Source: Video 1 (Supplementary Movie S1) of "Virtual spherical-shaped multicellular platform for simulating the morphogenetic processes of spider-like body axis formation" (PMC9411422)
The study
The authors film embryos of the common house spider Parasteatoda tepidariorum and build a computer model (a cell vertex model) in which polygonal cells cover a yolk-filled elastic sphere and move, divide and swap neighbours under set mechanical rules.

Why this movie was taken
It puts a real embryo beside the model. Left: a live embryo in bright light, with no marker described; stacks of 5-µm optical sections, taken every 5 min for 3 days, were merged into single in-focus images. Right: the simulation. Each polygon is the apical (outer) face of one surface cell; blue cells are embryonic, grey or colourless ones are the second cell type (abembryonic or extraembryonic). The clock at top left appears to read days:hours:minutes. No scale bar is seen; the modelled embryo is 570 µm across. It is not stated how the two panels are matched in time or view.

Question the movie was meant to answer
How does the surface of the real embryo change over time, and how far does the simulated one resemble it?

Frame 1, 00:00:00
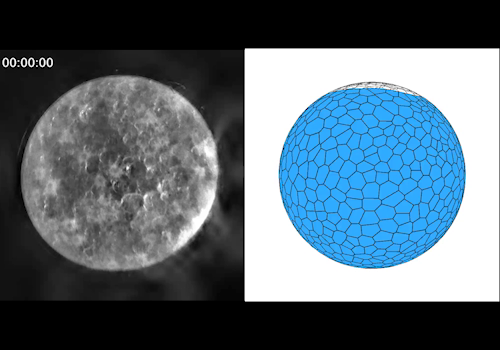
The spider embryo builds its body from a thin layer of surface cells wrapped around a large ball of yolk, which feeds the embryo and gives the layer a curved base to move on. In earlier work on this species, cells gather on one hemisphere as a germ disc, while larger, flatter cells cover the rest. A cluster called the cumulus then travels from the disc centre to its rim, carrying BMP (Dpp) signalling that breaks the radial symmetry. The disc opens and its cells rearrange into a segmented germ band. The movie asks how much of this surface change can come from division, neighbour exchange and movement on an elastic sphere, the rules given to the model cells.

At the start, the live embryo is still a nearly perfect sphere with no band, segments or limb buds, so the body axis is not yet visible in its shape. Rounded, refractile bodies, probably yolk granules, dominate the contrast, but a few faint star-shaped pale patches already lie among them. These are probably nuclei with surrounding cytoplasm; in this species they belong to yolk-filled cells that have been separate since about the 16-nucleus stage (PMC4982120). Cell borders and a germ-disc edge cannot be made out, so the exact stage is uncertain. The bright crescent at one margin could be denser material or uneven lighting. In the model, embryonic cells already form a continuous sheet across nearly the whole visible face, with second-type cells only at one edge and no obvious common direction of elongation.

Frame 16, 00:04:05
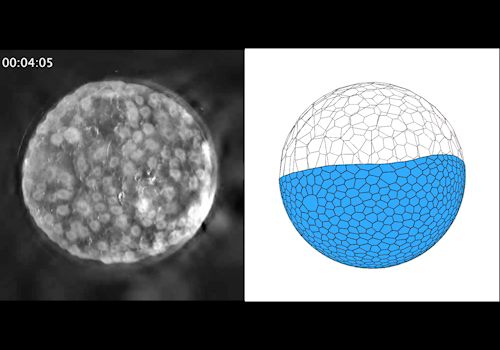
The embryo is building its surface cell layer. Pale star-shaped islands, each with a small central spot, become clearer and more widespread within the first half hour, and they are probably nuclei with surrounding cytoplasm reaching out between the yolk granules. Through about 03:15 they grow more numerous and smaller, and by 04:05 many are compact, rounded and crowded. Division, continued arrival from deeper yolk, or both would explain this; cell borders remain unclear.

Mainly after 03:00 the embryo contracts: its outline becomes bumpy, its diameter falls by about 4%, and a narrow space opens inside the envelope. In this species a contraction at about this stage creates the perivitelline space just before disc formation (PMC4982120). Rounding surface cells and fluid loss from the egg could both contribute.

In the model, embryonic cells withdraw from nearly the whole visible face to about half, becoming smaller and denser while larger second-type cells occupy the rest. This resembles germ-disc formation, but the live embryo shows no comparably sharp disc edge.

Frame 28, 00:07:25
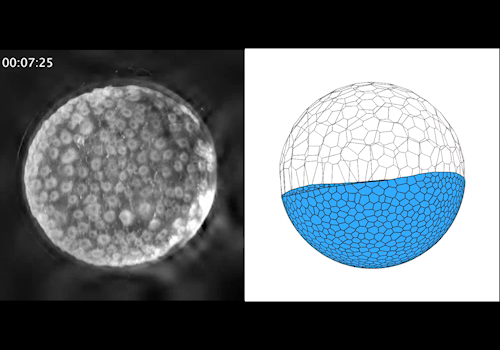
The embryo's surface cells are spreading into an evenly spaced layer while the whole visible layer drifts slowly to one side. The patchy clusters of 04:05 resolve by about 04:40 into separate pale bodies, many with a dark centre, probably nuclei ringed by cytoplasm. By 07:25 these rings are generally smaller and closer together, which fits continued division, although no division can be followed and some cells may still be arriving from the yolk. A few larger, brighter bodies persist among them, perhaps cells that have divided less or sit at another depth.

Cells across the visible face move the same way, through roughly 10° to 15° of arc, and keep most of their relative positions. The embryo is therefore probably turning inside its envelope, though a shift of the whole layer over the yolk would look similar.

Small rings crowd most along the bright margin, so the crescent seen at the start probably includes dense cells, though viewing the curved edge obliquely adds to the crowding. No disc edge is visible.

In the model, the embryonic domain contracts further and more slowly than before, and its cells pack tighter. Many second-type cells beside the border lengthen toward it, as though stretched by the retreating sheet.

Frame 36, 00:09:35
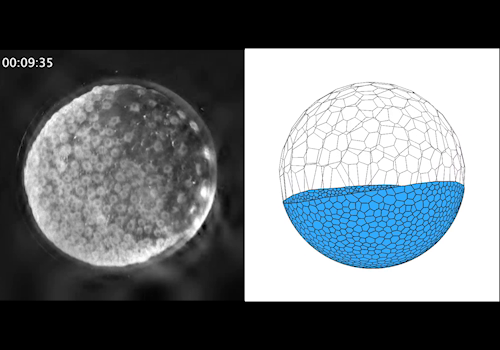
The embryo's surface layer is losing its even spacing: cells are gathering on one side of the yolk, probably the start of germ-disc condensation. Through 08:15 the ringed cells are still fairly uniform. By 08:45 they crowd toward one side, and by 09:35 many nearly touch there, while the opposite side has become dark, with scattered, partly star-shaped cells. In labelled embryos of this species the disc forms from an already continuous layer by coordinated cell-shape change, not by single-cell migration, and at equal division rates inside and outside it (PMC4982120). The dark side is therefore probably covered by cells that stay flat, with yolk showing through, rather than bare. The boundary is still a gradient, not an edge.

Recognisable bodies everywhere on the visible face drift toward the crowded side, through roughly 15° to 20°, so the earlier drift continues and the embryo is probably still turning. Such a turn would bring in only a narrow strip of new surface, much less than the dark region, so the cells have also been redistributed.

The bright crescent at the margin meanwhile breaks into isolated spots on the sparse side.

In the model, the embryonic domain shrinks only slightly, and second-type cells remain stretched toward its border. Both systems now show a dense and a sparse region, but only the model has a sharp border.

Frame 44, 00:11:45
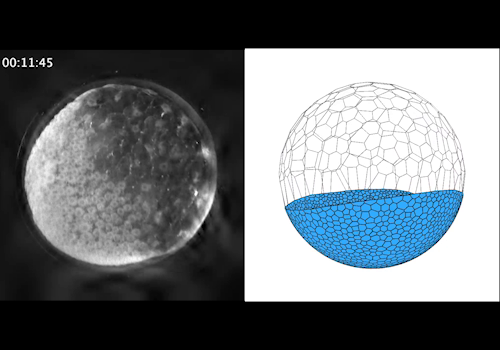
The embryo is condensing its germ disc, and the gradient of 09:35 is becoming a border. Cells on the dense side draw together steadily through about 11:00, and by 11:30 they form a nearly gap-free sheet of smaller rings that ends abruptly against the dark region along part of its margin. Elsewhere the margin is still ragged, with a few stragglers outside it. Narrowing of the disc cells' outer faces probably drives this: in this species those faces shrink nearly fourfold between the layer stage and the finished disc, and a disc still forms when division is blocked (PMC4982120). Covering cells and disc cells drift the same way, through roughly 15°, so turning of the embryo accounts for part of the border's retreat.

Across the border, thin outlines and bright points now appear between widely spaced nuclei, probably junctions of large, flattened cells. This supports a very thin epithelium over the yolk, spreading as the disc withdraws.

In the model, the embryonic domain retracts slightly and bordering second-type cells stay stretched. The two now resemble each other more, but the live border cells show no clear matching elongation.

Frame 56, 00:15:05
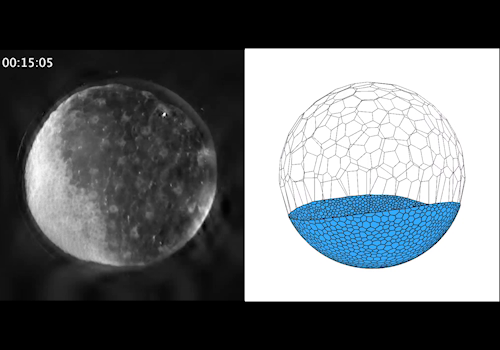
The embryo's germ disc is tightening into a compact epithelium with a distinct edge. Retreat is fastest up to about 13:25 and slower afterwards. The part of the margin that was ragged at 11:45 catches up: dark gaps between its cells close by about 14:00, and by 15:05 small, poorly resolved rings abut along nearly the whole visible border. Further narrowing of the disc cells' outer faces probably drives this; division makes cells smaller too, but it is not needed for disc formation in this species (PMC4982120).

Outside the disc, the probable nuclei of the flattened cells remain sparse. All of them drift toward the disc, so some turning of the embryo is likely, but not by equal amounts. One ringed cell just beyond the border follows the retreat, while a star-shaped neighbour farther out moves only about half as far. Uniform rotation alone would not easily explain that difference; it fits a thin covering pulled and stretched by the disc.

In the model, the embryonic domain also shrinks slightly and packs tighter, with bordering second-type cells still elongated. The disc edges now match well, although comparable elongation remains unclear in the live embryo. No cumulus is visible yet.

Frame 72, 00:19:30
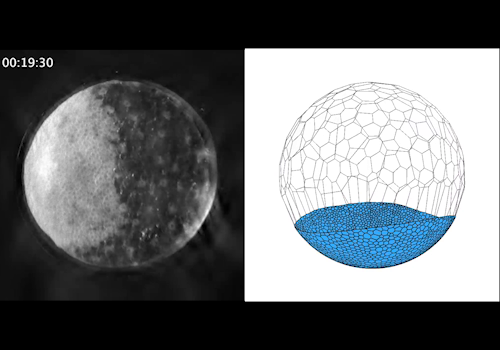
The embryo is probably turning its surface relative to the viewer, bringing more of the germ disc into view. The border barely moves until about 16:30, then sweeps outward over the sparse side through 19:30, but it gives way at its opposite end, where dark, sparsely populated surface replaces disc. A pale cell on the border travels with it, and nearby covering cells shift broadly the same way. If the disc were re-spreading, its cells should enlarge and part; instead, the newly exposed rings stay small, even and tightly packed. Some true sliding of the disc over the yolk cannot be excluded, and the cause of the turn is not visible.

The border's position is therefore an unreliable measure of contraction, and part of the retreat I described up to 15:05 may also have been rotation.

The model keeps a fixed view as its embryonic domain contracts slightly and packs tighter, so the opposite border movements need not contradict it. No distinct cumulus is visible.

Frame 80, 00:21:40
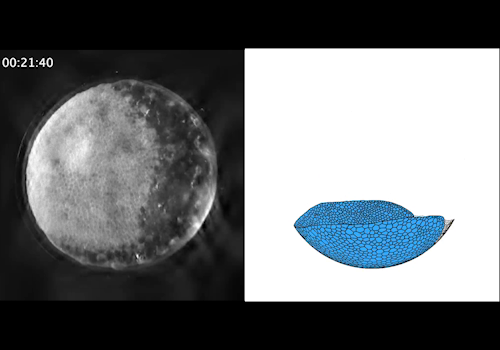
The embryo keeps rotating relative to the viewer, bringing deeper parts of the germ disc into view, and a brighter patch now stands out within it. The glare at the disc side of the embryo separates by about 20:20 into a crescent that stays at the margin and a patch that travels inward, rounding up by 21:25. Since it moves with the tissue, lighting alone is unlikely. It may be a locally thickened cell cluster, such as the one from which the cumulus arises. So the cumulus I could not distinguish at 19:30 may already have been there, foreshortened near the margin. Patch and border shift by similar amounts, so I see no clear migration through the disc, and its small, packed rings do not suggest spreading.

In the model, most second-type cells vanish abruptly by 19:45, presumably a change in simulation setup or display. A small second-type sector then widens slightly at one point on the rim, breaking radial symmetry. The live disc shows no matching opening.

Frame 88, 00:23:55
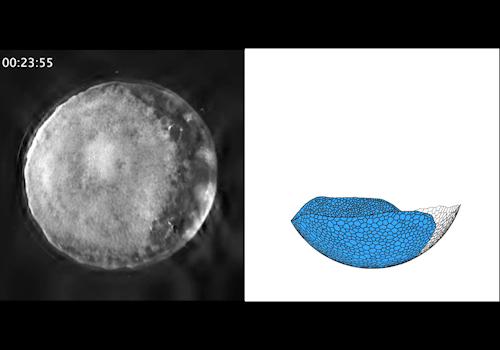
The embryo is still turning its germ disc toward the viewer, and the probable cumulus cluster is mostly being carried along. The bright patch moves steadily inward from the disc-side margin, and the opposite border and bright points among the covering cells move the same way. Allowing for the sphere's curvature, patch and border turn through roughly equal angles, so I see no clear migration through the disc. The patch looks oval until about 23:05, then broader and rounder by 23:55; less foreshortening could explain this, or a slight rearrangement of the cluster. Dark flecks come and go beside it, perhaps thinner places in the sheet. Packed small rings persist, so the disc is not obviously re-spreading.

In the model, the second-type sector widens into a broad wedge as embryonic cells retreat at that one side, probably representing the disc opening toward a germ band. The visible live border shows no such opening, so the model now looks further advanced, although the opposite rim remains hidden.

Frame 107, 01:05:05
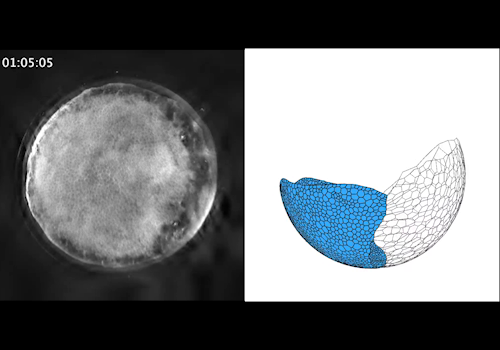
The embryo's cumulus is now probably migrating through the germ disc. Until about 01:02:20 the bright cluster stays compact and drifts together with the border, as rotation would produce, keeping about 46° of arc from the rim. It then moves ahead while the border almost stops, and by 01:05:05 the gap is only about 20°. Rotation cannot explain this change of spacing. The cluster looks broader and more diffuse as it leaves, then brightens near the rim. Small rings stay packed along its path, which fits cells travelling beneath an intact epithelium, as known in this species, where the cumulus carries the Dpp signal that marks the future dorsal side. Another pale area stays near the border, so brightness alone does not identify the cumulus.

In the model, second-type cells now occupy about half the visible surface as the near edge of the embryonic sheet retreats. A small patch of densely outlined cells appears beyond that edge. It is probably the far half of the sheet, seen from inside through the transparent second-type cells, so the apparent indentation is where the two edges overlap in this view. The live disc has not opened, so the model remains ahead if the clock applies to both.

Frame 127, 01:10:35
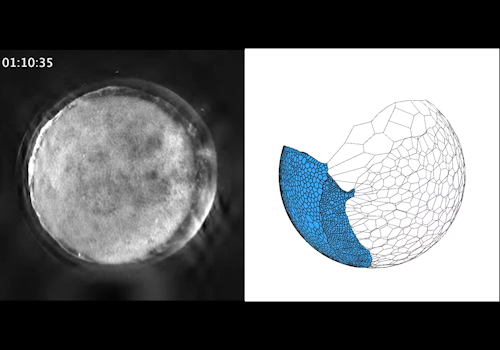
The embryo's cumulus probably completes its migration and settles at the germ-disc rim. The bright cluster covers most of the remaining distance by about 01:05:55, when its centre lies about 13° of arc inside the border, and it keeps that distance afterwards while gathering into a compact, brighter body against the border by 01:08:40. By 01:10:35 it looks longer and less distinct, through spreading along the rim or foreshortening. In this species, arrival precedes the conversion of nearby disc cells into the dorsal field, where the disc opens (PMC9574639). Small packed rings still cover the sheet, so no opening is clear.

The border beside the cumulus holds its place, but elsewhere the disc seems to spread: its ragged border becomes smoother as it advances over the sparse side, and dark margin narrows at other places too, more than the slight turn of the embryo explains. Darker patches become more obvious behind the cumulus and across the centre, perhaps where the sheet thins or underlying cells have redistributed.

In the model, second-type cells expand further, some stretched toward a pointed notch. The near half of the embryonic sheet narrows, so more of its far half shows from inside, through the transparent second-type cells, as a densely outlined band beyond the near edge. The model remains ahead in opening.

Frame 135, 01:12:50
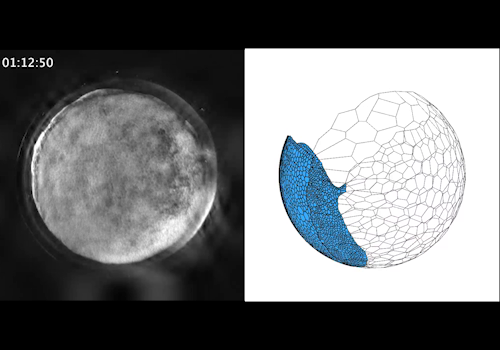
The embryo is probably beginning to open its germ disc near the place the cumulus reached. A dark, grainy arc develops just inside the former rim from about 01:11:25 and is broader and more sharply mottled by 01:12:50, with small bright spots scattered along its outer side. Local flattening or parting of disc cells, exposing yolk texture, would produce this; in this species, disc cells where the cumulus arrives become larger and flat and form the extraembryonic dorsal field (PMC9574639). Individual cells cannot be followed, so this remains an inference.

The bright cluster stays compact until about 01:12:00, then becomes speckled and fragmented, so its cells are probably dispersing. The patch, the dark arc and the rest of the visible sheet also shift together toward the margin, by about 6°, so the embryo has begun to turn again.

In the model, second-type cells keep expanding. The near half of the embryonic sheet continues to narrow, and its far half, seen from inside, takes up more of the visible crescent. The live embryo may now be starting the opening that the model already shows, but without a clean edge.

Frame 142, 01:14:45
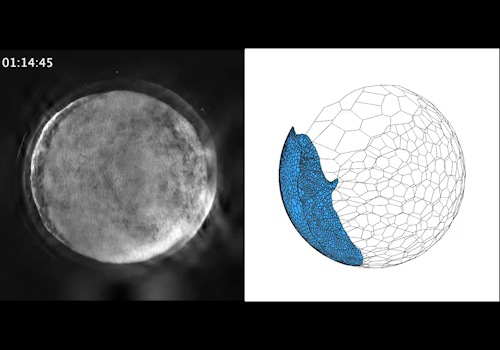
The embryo is turning inside its envelope toward the cumulus side. Fine texture at the centre, the flanks and both margins shifts together, fitting one turn of about 16° over these two hours, although sliding of the whole sheet over the yolk would look the same. The grainy arc where I inferred opening is carried outward until, by 01:14:45, it is a narrow speckled zone beside the margin. On the opposite side, a dark, grainy strip appears around 01:13:55 and widens, bounded by a fairly clear tissue edge. This is probably the far disc rim coming into view, with sparse covering cells beyond it.

The arc's narrowing is expected from foreshortening, so it does not show the opening closing; equally, it has not clearly progressed, and 01:12:50 remains a tentative start. Between the two edges the sheet looks more even, and no segments or distinct cumulus can be made out.

In the model, the visible embryonic crescent, mostly its far half seen from inside, narrows slightly and its pointed projection draws back.

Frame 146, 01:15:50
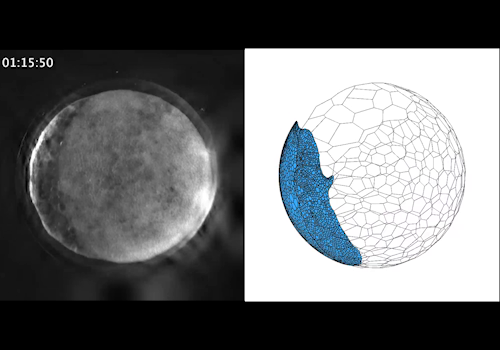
The embryo keeps turning toward the cumulus side, now faster: the visible sheet swings through about 20° in an hour, the quickest step at about 01:15:15. The grainy arc where I inferred opening fades into the margin by about 01:15:35, while on the opposite side the dark strip widens. By 01:15:50 a fairly smooth edge separates the finely textured sheet from this strip, where coarse, rounded dark bodies with pale rims are probably yolk seen through a thin covering, or flattened cells themselves.

The central texture moves with both margins, and a turn of this size is enough to widen the strip, so retraction of the far rim need not be involved. The inferred opening can no longer be judged, since its site has largely left view. No segments are evident. The outline is by now slightly oval, close to a tenth longer than wide.

In the model, the embryonic crescent narrows only slightly and its projection shrinks, while second-type cells fill most of the visible surface. Both now show a packed sheet with a sharp edge, but the live sheet still covers most of its face.

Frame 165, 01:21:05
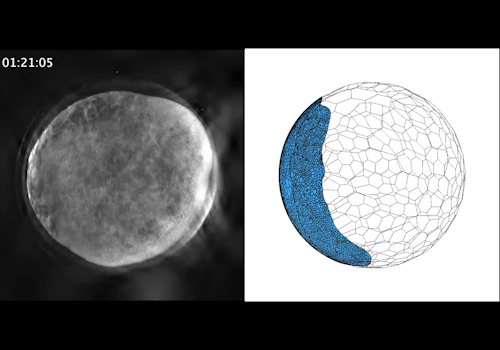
The embryo's sheet stops drawing back from its far rim and probably spreads over the yolk again, while the embryo changes its direction of turning. The turn toward the cumulus side fades by about 01:17:30. After 01:19 the tissue swings about 10° around a point near the bright margin, which brings darker, coarsely mottled surface in along a neighbouring part of the margin. Near the far rim, however, fine tissue moves farther outward than such a turn predicts, and the dark strip narrows until by 01:21:05 it persists mainly as small patches at either end. Local spreading of the sheet would explain that, though texture there is hard to follow.

The embryo's oval outline becomes only slightly more marked, about 11% longer than wide, so most of this flattening was present before. A dark cleft opens beside the bright margin. Tension in the condensing sheet may be deforming the soft yolk, with the cleft perhaps a fold or a lifted thin covering. No segments are evident.

In the model, the embryonic crescent lengthens at both ends and narrows midway as its projection flattens into a smooth edge. This resembles convergent extension, in which exchanging neighbours lengthen a tissue, though no exchanges can be followed.

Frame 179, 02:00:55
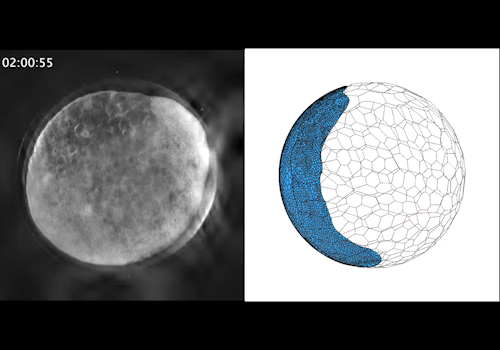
The embryo is exposing more of its thin extraembryonic covering as the packed sheet shifts around the yolk, probably through renewed rotation plus some opening of the sheet. Tissue across the whole visible face moves the same way, through about 13°. The earlier far-rim strip is nearly gone by about 01:22:25, while the coarse region beside it extends inward, most clearly between 01:23:30 and 02:00:55. It resolves into a honeycomb of dark bodies with pale rims, perhaps large flattened cells or yolk granules beneath them. One flank ends sharply against bright embryonic tissue, but the inner boundary remains gradual. A pale patch in the sheet drifts in broadly the same direction as the honeycomb, supporting rotation; it cannot tell us whether this is the dorsal field.

The outline stays slightly oval, about a tenth longer than wide, so the flattening persists while the embryo turns. No segments are evident.

In the model, the embryonic crescent keeps lengthening at both ends and narrows slightly midway, consistent with continued convergent extension.

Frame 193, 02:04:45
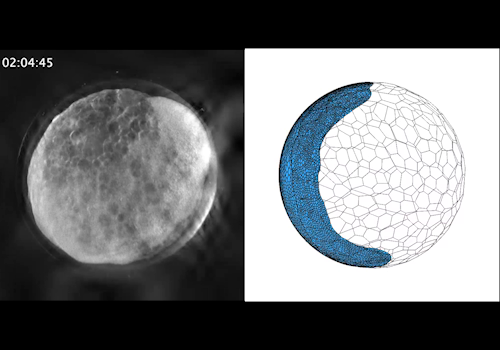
The embryo keeps turning slowly, bringing more of its thinly covered, yolk-rich side into view. Over these four hours the sheet turns about 15°, and the honeycomb's border with the finer tissue moves inward by about the same amount as the tissue beside it. Rotation can therefore account for most of the new exposure, although some thinning or opening of the sheet may add to it. A large pale-rimmed body nearer the margin moves less, partly because the curved edge foreshortens its path. The honeycomb fills in between its separate clusters, mostly after about 02:03:25, and by 02:04:45 its border is much clearer.

Rounded dark bodies also emerge across the central sheet from about 02:02:50, blurred as though seen through tissue. They are probably yolk granules becoming visible as overlying cells flatten or move aside, although a change in focus could contribute. Their resemblance to the honeycomb favours yolk there too. Bright, fine-grained tissue persists along the flanks, perhaps the denser germ band, but no segments are evident.

In the model, the embryonic crescent extends at both ends, faster at one, and narrows very little midway. The live exposed region now looks more like the model's second-type region.

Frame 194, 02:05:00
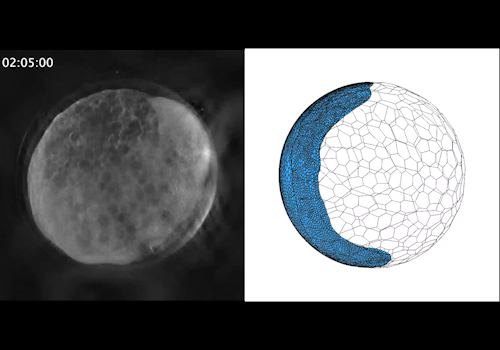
The embryo hardly changes over these 15 minutes: the sheet neither clearly opens further nor closes. The large pale-rimmed body, the main honeycomb rims and several rounded dark bodies beneath the central sheet keep almost the same positions and spacing. Any rotation has therefore nearly stopped for now. The persistence of those dark bodies supports real structures, probably yolk granules under thin tissue, rather than passing focus effects.

The whole embryo becomes dimmer at once, which points to illumination rather than thinning, so the loss of brightness along the flanks does not mean that embryonic cells have left. The honeycomb still meets the finer tissue at about the same place. A small bright, curved rim appears beside the cleft near the margin, possibly a yolk granule or fold coming into view, but a single appearance cannot establish tissue movement. No segments are evident.

In the model, the embryonic crescent and its border show no clear change.

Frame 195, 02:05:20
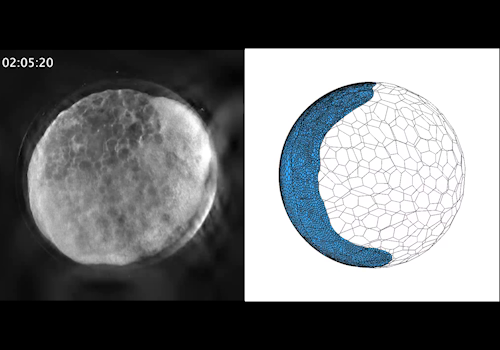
The embryo again changes little over 20 minutes; what returns is mainly brightness and sharpness. The flanks regain their earlier brightness, which supports a lighting cause for the dimming at 02:05:00 and confirms that dense embryonic tissue is still there. Several rounded dark bodies beneath the central sheet keep their spacing, so they are probably yolk granules under thin tissue. They and the rest of the visible sheet shift together by almost 2°, in the direction that has been bringing the honeycomb inward, so a slow turn has probably resumed, while no separate opening shows.

More of the honeycomb's pale rims now resolve, but its border moves no more than this small turn, so this is probably clearer imaging rather than new exposure of yolk. The fine grain across the flanking sheet suggests small, packed cells, though borders cannot be traced. The curved rim beside the cleft has gone, so I would no longer read it as a fold or granule moving into view. No segments are evident.

In the model, the embryonic crescent's ends advance barely, if at all.

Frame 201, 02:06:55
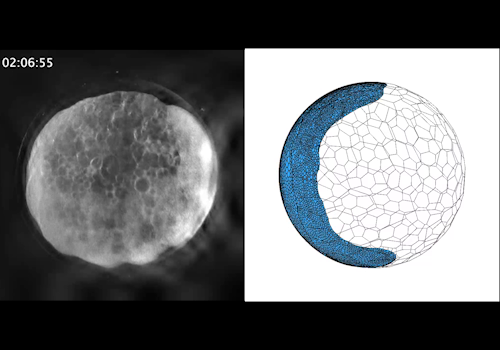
The embryo's yolk-rich, thinly covered region is moving farther onto the visible face because the whole embryo is rotating again, by about 23° in an hour and a half and fastest after about 02:06:10; some widening of the opening is possible too. One large round body with a pale rim travels steadily inward. A smaller ring, a smooth dark patch and the sharp border of the flank move in broadly the same direction, while more honeycomb appears behind them. Yolk flow alone should not carry the border along, though slightly unequal shifts leave room for sheet thinning or yolk movement. The large body's smooth, round shape favours a yolk granule over a flattened cell.

The flank now stands above the honeycomb as a raised shoulder, which fits a thick germ band meeting a much thinner covering. The far margin becomes shallowly notched by 02:06:55, with a few faint bulges at roughly even spacing. Early segmental bulges would explain that better than a single fold, but they are still too shallow to be sure.

In the model, the embryonic crescent's ends advance slowly, one more than the other, with almost no narrowing midway.

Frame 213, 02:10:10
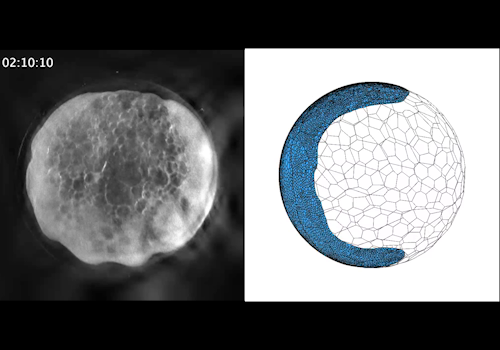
The embryo's germ band is probably taking on a segmented form around the exposed yolk. The rounded bulges and notches first hinted at by 02:06:55 deepen and spread along the far flank from about 02:07:25, and by 02:10:10 they make a regular series continuing around the end of the embryo, about 30° of the outline apart. This strengthens the case for segments or early limb buds, which in this species form on the most dorsal part of the germ band (PMC7128006), the part that would border the yolk here. Folds are less likely because the bulges persist and repeat, but internal segment borders are still not visible. Near the opposite flank a bright, dome-like lobe emerges between dark grooves late on, perhaps a head or tail lobe.

The honeycomb advances toward that end mainly before about 02:08:00, as the last part of the turn. Afterwards several clusters nearly hold position while rims sharpen and individual bodies change, so rotation has probably slowed and yolk may be rearranging beneath thin covering. Dense tissue now clearly borders the yolk on several sides.

In the model, both crescent ends advance, one overtaking the other, with slight narrowing midway. The live bulges have no counterpart there.

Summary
The spider embryo builds its body from a thin cell sheet on a large yolk ball, probably by dividing, crowding together, opening and lengthening that sheet. From 00:00 to 00:07:25, probable nuclei with surrounding cytoplasm became more numerous, smaller and evenly spaced; mainly between 00:03:00 and 00:04:05 the embryo contracted by about 4% in diameter. Between about 00:08:45 and 00:15:05, cells gathered on one side into a packed germ disc with a distinct edge, while sparse, flattened cells covered the rest. In this species that step comes from cell-shape change, not single-cell migration (PMC4982120). The embryo then turned through more than 80°, and a bright cluster, probably the cumulus, crossed the disc to its rim, mostly between 01:02:20 and 01:05:55, and settled there compactly by 01:08:40. In this species the cumulus carries Dpp signalling, which starts a dorsal field. A grainy arc near the arrival site by 01:12:50 was a tentative opening, later carried out of view by another turn. From 02:00:55, thinly covered yolk came into view between flanks of dense tissue, largely through rotation, and by 02:10:10 repeated bulges about 30° apart lined the margin, probably segments or limb buds.

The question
The movie answers partly. The live surface goes from scattered cells to a disc with a distinct edge (00:15:05), a sheet covering most of the visible face (01:10:35), and dense tissue bordering exposed yolk (02:10:10). The model resembles it best at 00:15:05, with small packed cells against larger, sparse ones, and broadly at the end, when its crescent has lengthened around the second-type cells. It differs in timing and detail: it was already opening by 00:23:55, its border cells stretch clearly, and it forms no bulges. From about 01:05 much of the model's visible crescent is probably the far half of its sheet seen from inside, so it is not a face-on match to the live view. Rotation, unclear live cell borders and unstated matching of view and time prevent comparison cell by cell. Resemblance alone cannot show that the embryo uses the model's rules.

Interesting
First, covering cells near the retreating disc edge moved unequally by 00:15:05: one followed closely, another about half as far. The disc may pull and stretch its covering. I am moderately unsure, because the embryo was probably turning as well. Membrane-labelled tracking and laser cuts across the border would test it.

Second, the embryo turned repeatedly relative to the viewer: more than 80° from 00:16:30 to 00:23:55, more than 50° from about 01:11:45 to 01:17:00, and about 30° from 02:05:20 to 02:08:00. Tissue forces or shifting yolk weight might drive this. I am fairly confident that it turned, but not of the cause. Tracking cells and yolk against the envelope in differently oriented embryos, with and without myosin inhibition, would separate these.

Third, the outline went from nearly round to about 10% longer than wide by 01:14:45, and stayed so through the turns that followed. Tension in the sheet may deform soft yolk, or the envelope may press on the embryo. I have low confidence in the cause. Light-sheet imaging of whole-embryo shape, with laser cuts to measure tension, would decide; a yolk that deforms this way would matter for the model's elastic sphere.

